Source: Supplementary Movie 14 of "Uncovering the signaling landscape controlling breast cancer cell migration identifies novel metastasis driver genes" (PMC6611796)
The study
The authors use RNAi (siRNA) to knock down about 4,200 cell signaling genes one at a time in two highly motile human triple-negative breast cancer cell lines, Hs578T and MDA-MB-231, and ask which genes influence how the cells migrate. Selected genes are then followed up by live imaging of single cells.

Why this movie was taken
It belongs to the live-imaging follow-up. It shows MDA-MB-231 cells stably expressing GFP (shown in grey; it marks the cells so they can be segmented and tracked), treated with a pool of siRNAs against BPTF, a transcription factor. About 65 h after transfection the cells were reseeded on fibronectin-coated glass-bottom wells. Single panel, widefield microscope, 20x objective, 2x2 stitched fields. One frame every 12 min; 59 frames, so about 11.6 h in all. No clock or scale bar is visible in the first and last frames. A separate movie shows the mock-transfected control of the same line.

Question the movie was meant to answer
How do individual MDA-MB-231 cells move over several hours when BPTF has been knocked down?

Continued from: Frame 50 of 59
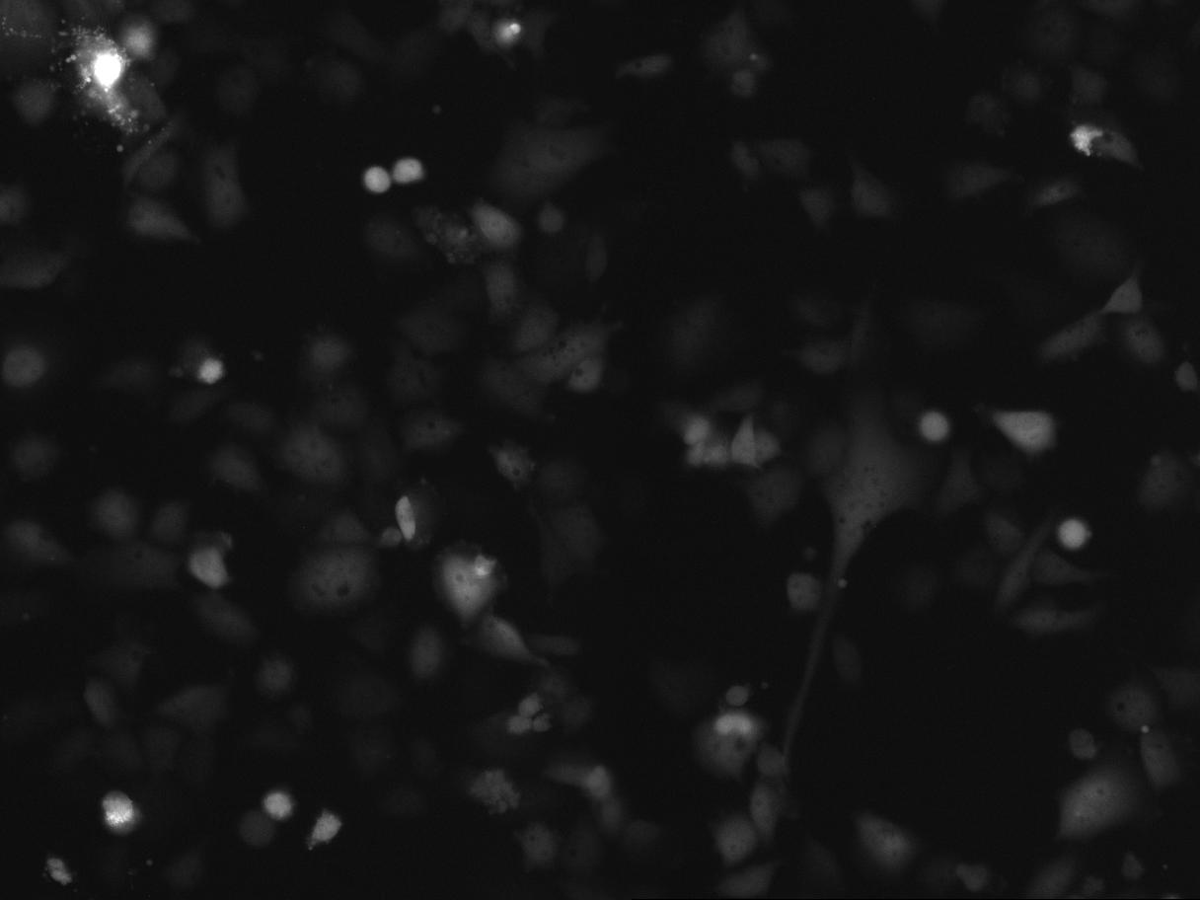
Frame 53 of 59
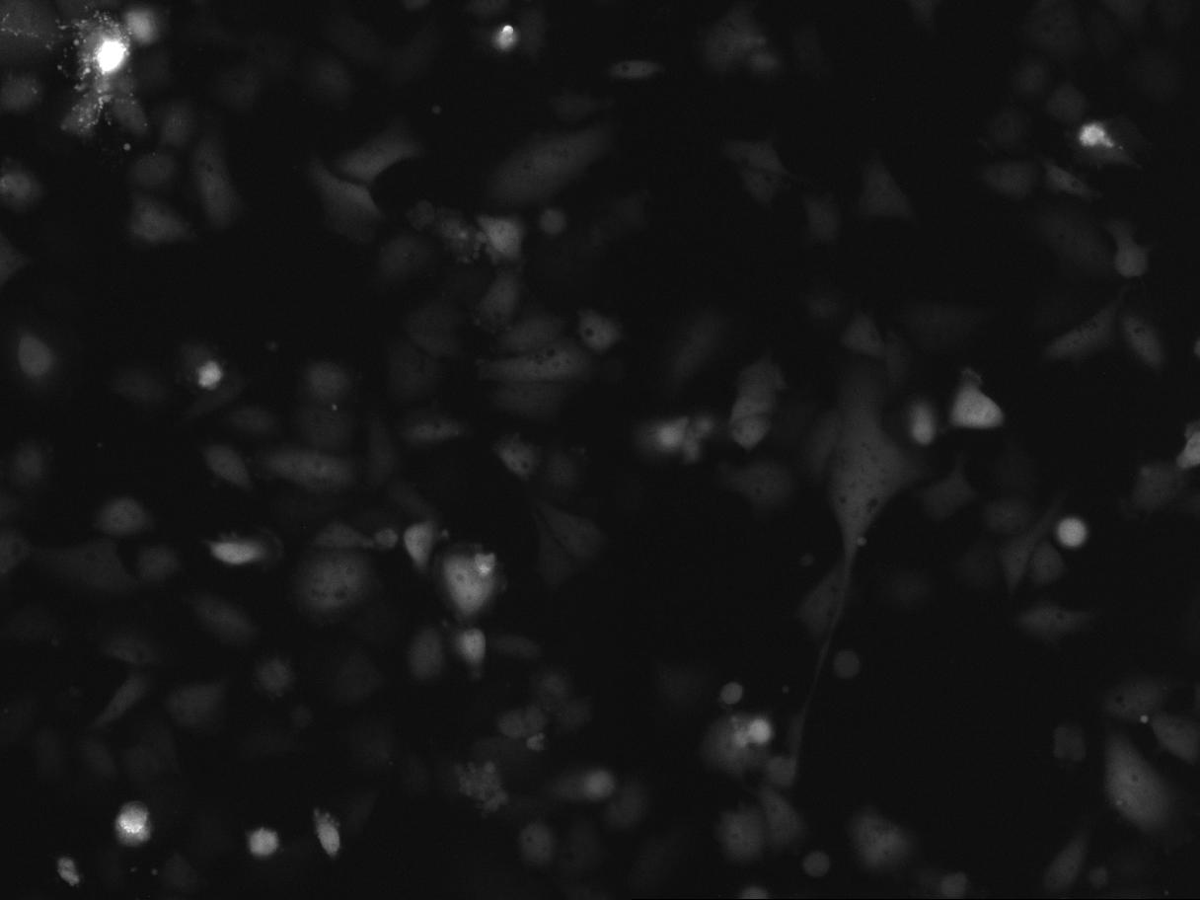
The two equal spheres near the upper centre re-adhere to the fibronectin in turn: one has gone dim and spread by frame 51, both have by frame 52, and by frame 53 they are broad daughters still touching at a narrow point. This confirms that the gliding cell was in mitosis, and its weakened grip was temporary.

The giant cell's lower extension thins to a thread from frame 51 while its far end stays near the same place and its vacuolated body barely moves. That weakens my reading of two active ends and again favours an anchored tail under tension. A small round neighbour spreads against its neck.

The bright triangular cell sends a thin, probably lamellipodial, fringe from its point, and its body follows by frame 53, as in protrusion-led crawling. The sphere ahead becomes oval, possibly beginning to divide, while the more distant sphere stays round. Beside the thinning tail, a dim spindle rounds within one interval, from either mitotic entry or lost adhesion.

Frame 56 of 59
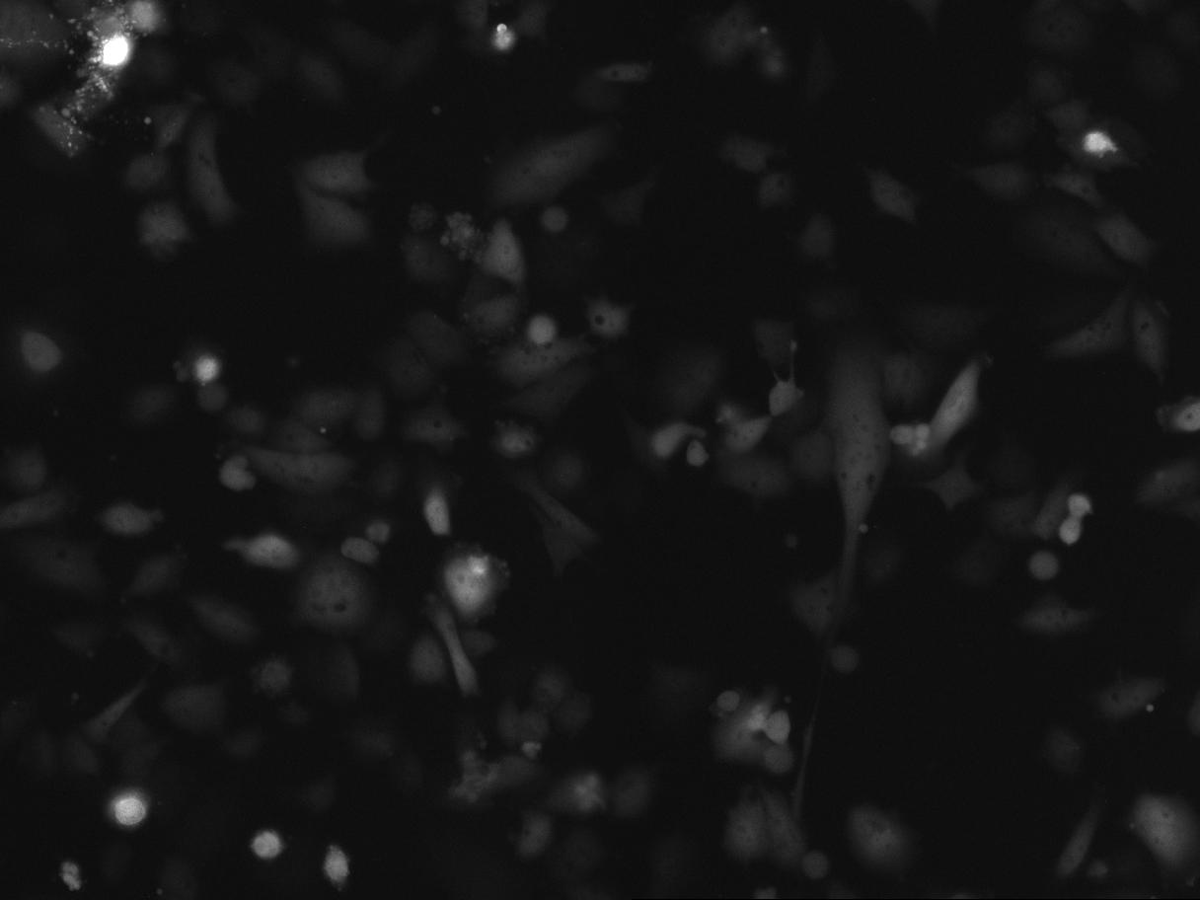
Two more knockdown cells now appear to divide, which settles both spheres beside the giant cell. The nearer one, oval at frame 53, becomes two-lobed by frame 54 and then two flattening bodies against the bright triangular cell. The farther one, round since about frame 48, stays single through frame 55 and becomes two equal, touching lobes by frame 56. Over an hour of rounding before a split within one interval fits mitosis, although the second pair could still merge, as earlier lobes did.

The triangular cell stretches into a spindle, while two compact cells flanking the large bright cell elongate by frame 54; the upper one then shortens away from it, probably as its rear releases. The lower-right teardrop loses its point and broadens. In the upper right, the apoptotic cluster is now one compact clump lying over the neighbour's spread body, as if engulfed, though a clump resting on top would look the same.

The giant cell narrows into a column and its thread fades, yet its vacuoles hardly move. The tail is probably still anchored, with no recoil yet. Left of it, a contracting cell trails fine strands, probably retraction fibres still held by fibronectin.

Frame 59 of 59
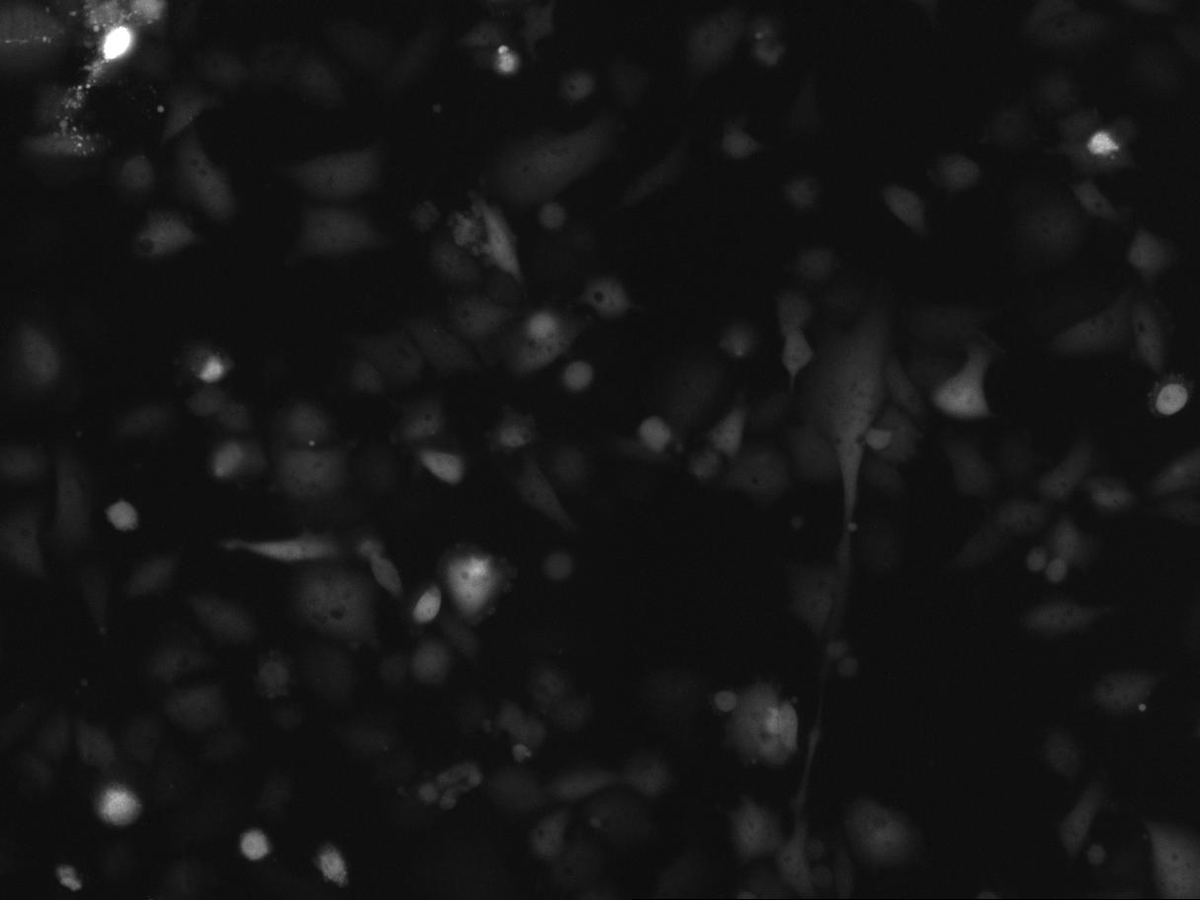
The knockdown cells end the movie still migrating and dividing. The farther sister lobes beside the giant cell separate by frame 57 and flatten into dim, spread cells by frame 59, so that mitosis now looks secure. The sphere below them becomes oval, then two small equal bodies at frame 59. The sphere beside the giant cell's thread, round since frame 53, does the same, so its rounding was probably mitotic entry rather than lost adhesion.

Rear release is clear in the spindle below the large bright cell. It tapers until frame 58, then is replaced within one interval by a compact oval near its former upper end, probably as its lower adhesions fail and myosin tension recoils the body. Farther left, a stubby cell steadily stretches into a long spindle, while its neighbour rounds up.

The giant cell's upper body broadens and its neck narrows upward, yet its thread persists, favouring advance against an anchored tail with no recoil seen.

Overall, BPTF siRNA leaves protrusion, contraction, release and cytokinesis operating, but these cells step only about half as far per 12 min as those in the mock-transfected movie. One movie of each suggests slowing without proving it.

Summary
MDA-MB-231 cells crawl by protruding at a front, gripping fibronectin and pulling in the rear; division interrupts this with rounding and re-adhesion. BPTF loss would act on this machinery indirectly, through gene expression. Most knockdown cells were already spread at the start, and within 1.2 h some had crawled about a cell length.

Throughout, cells stretched into spindles, contracted and respread, sometimes along a new axis in under an hour. Tails often released within one 12-min interval (7.2 h, 11.6 h), probably as adhesions yielded to myosin tension. The giant vacuolated cell first protruded a long process, retracted the opposite arm by 4 h, crossed several cell widths, rebuilt its polarity around 7.6 h, and ended with its body advancing from a very long, unreleased thread.

Mitoses recurred, with clear pairs at about 2.6, 7.2 and 9.8 h; daughters usually flattened within 36 minutes or so. A few cells died: an upper-right cell fragmented at 6 h, and a body near the bottom edge broke up by about 10 h after its two lobes had merged. A bright, blebbed mass that appeared at the upper-left corner at 7.2 h held far more GFP than the part of the cell it replaced, so its origin is uncertain. In other work, BPTF siRNA in this line raised apoptosis about threefold and lowered the S-phase fraction [PMC9748419].

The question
The movie answers how they move. BPTF-siRNA cells move mostly as individuals, in a stop-and-go mesenchymal manner: they elongate, protrude, hold a trailing tail, release it and often turn. Frames 1–7 show crawling across open substrate, 17–25 reorientation and fan-shaped polarity, 34–37 and 56–59 abrupt rear release, and 50–53 protrusion-led advance. Many cells change shape with little net travel, and touching cells often separate. Rounding for division or weak grip interrupts movement.

Set against the mock-transfected movie, they look slower and rounder. Automatic tracking gives a median step per 12 min, and a net path over 2 h, about half those of the mock cells, at similar cell numbers. Directional persistence differs little (0.49 against 0.53). Cells more than twice as long as wide make up about 14% here and 30% in the mock. In the same comparison, cells depleted of integrin β1 moved even less. This suggests that BPTF loss lowers speed and elongation more than steering, but it rests on one field of each, and knockdown must be confirmed, since the GFP reports only cell shape and position.

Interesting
First, the giant cell's thread grows to several cell lengths, is beaded, and at frame 59 reaches a cell near the bottom edge. It could be a tail that cannot release or a bridge to another cell. A giant cell in the mock movie draws out a similar thread, so it is probably not specific to BPTF loss. I am confident of the thread, but not of its nature. Paxillin, tubulin and DNA imaging, or laser cutting to see which end recoils, would separate these.

Second, some divisions seem to fail. One round cell forms two equal lobes (frames 9–10), then becomes a single sphere with the same total GFP and spreads as one cell. Two lobes near the bottom edge merge at frames 31–33. An upper-right cell stays rounded for over 3.5 h, then respreads undivided. Furrow regression or slippage could create large polyploid cells like the giant one, but blebbing or weak adhesion fit too, and the mock field also holds giant cells; confidence is moderate for the first, low for the rest. H2B and membrane markers, with binucleate counts against mock, would test it.

Third, a neighbour of the upper-right dead cell extends a process to its fragments (frames 39–46), moves up to them and ends with the compacted clump lying over its body. Cancer cells can act as non-professional phagocytes [PMC6695441], so this may be engulfment, but a clump resting on top is possible; I am confident of the contact, not of uptake. Fragments from the upper-left mass also form trails by frame 59, some over a moving neighbour. Annexin V, a pH-sensitive dye and confocal imaging would show uptake.

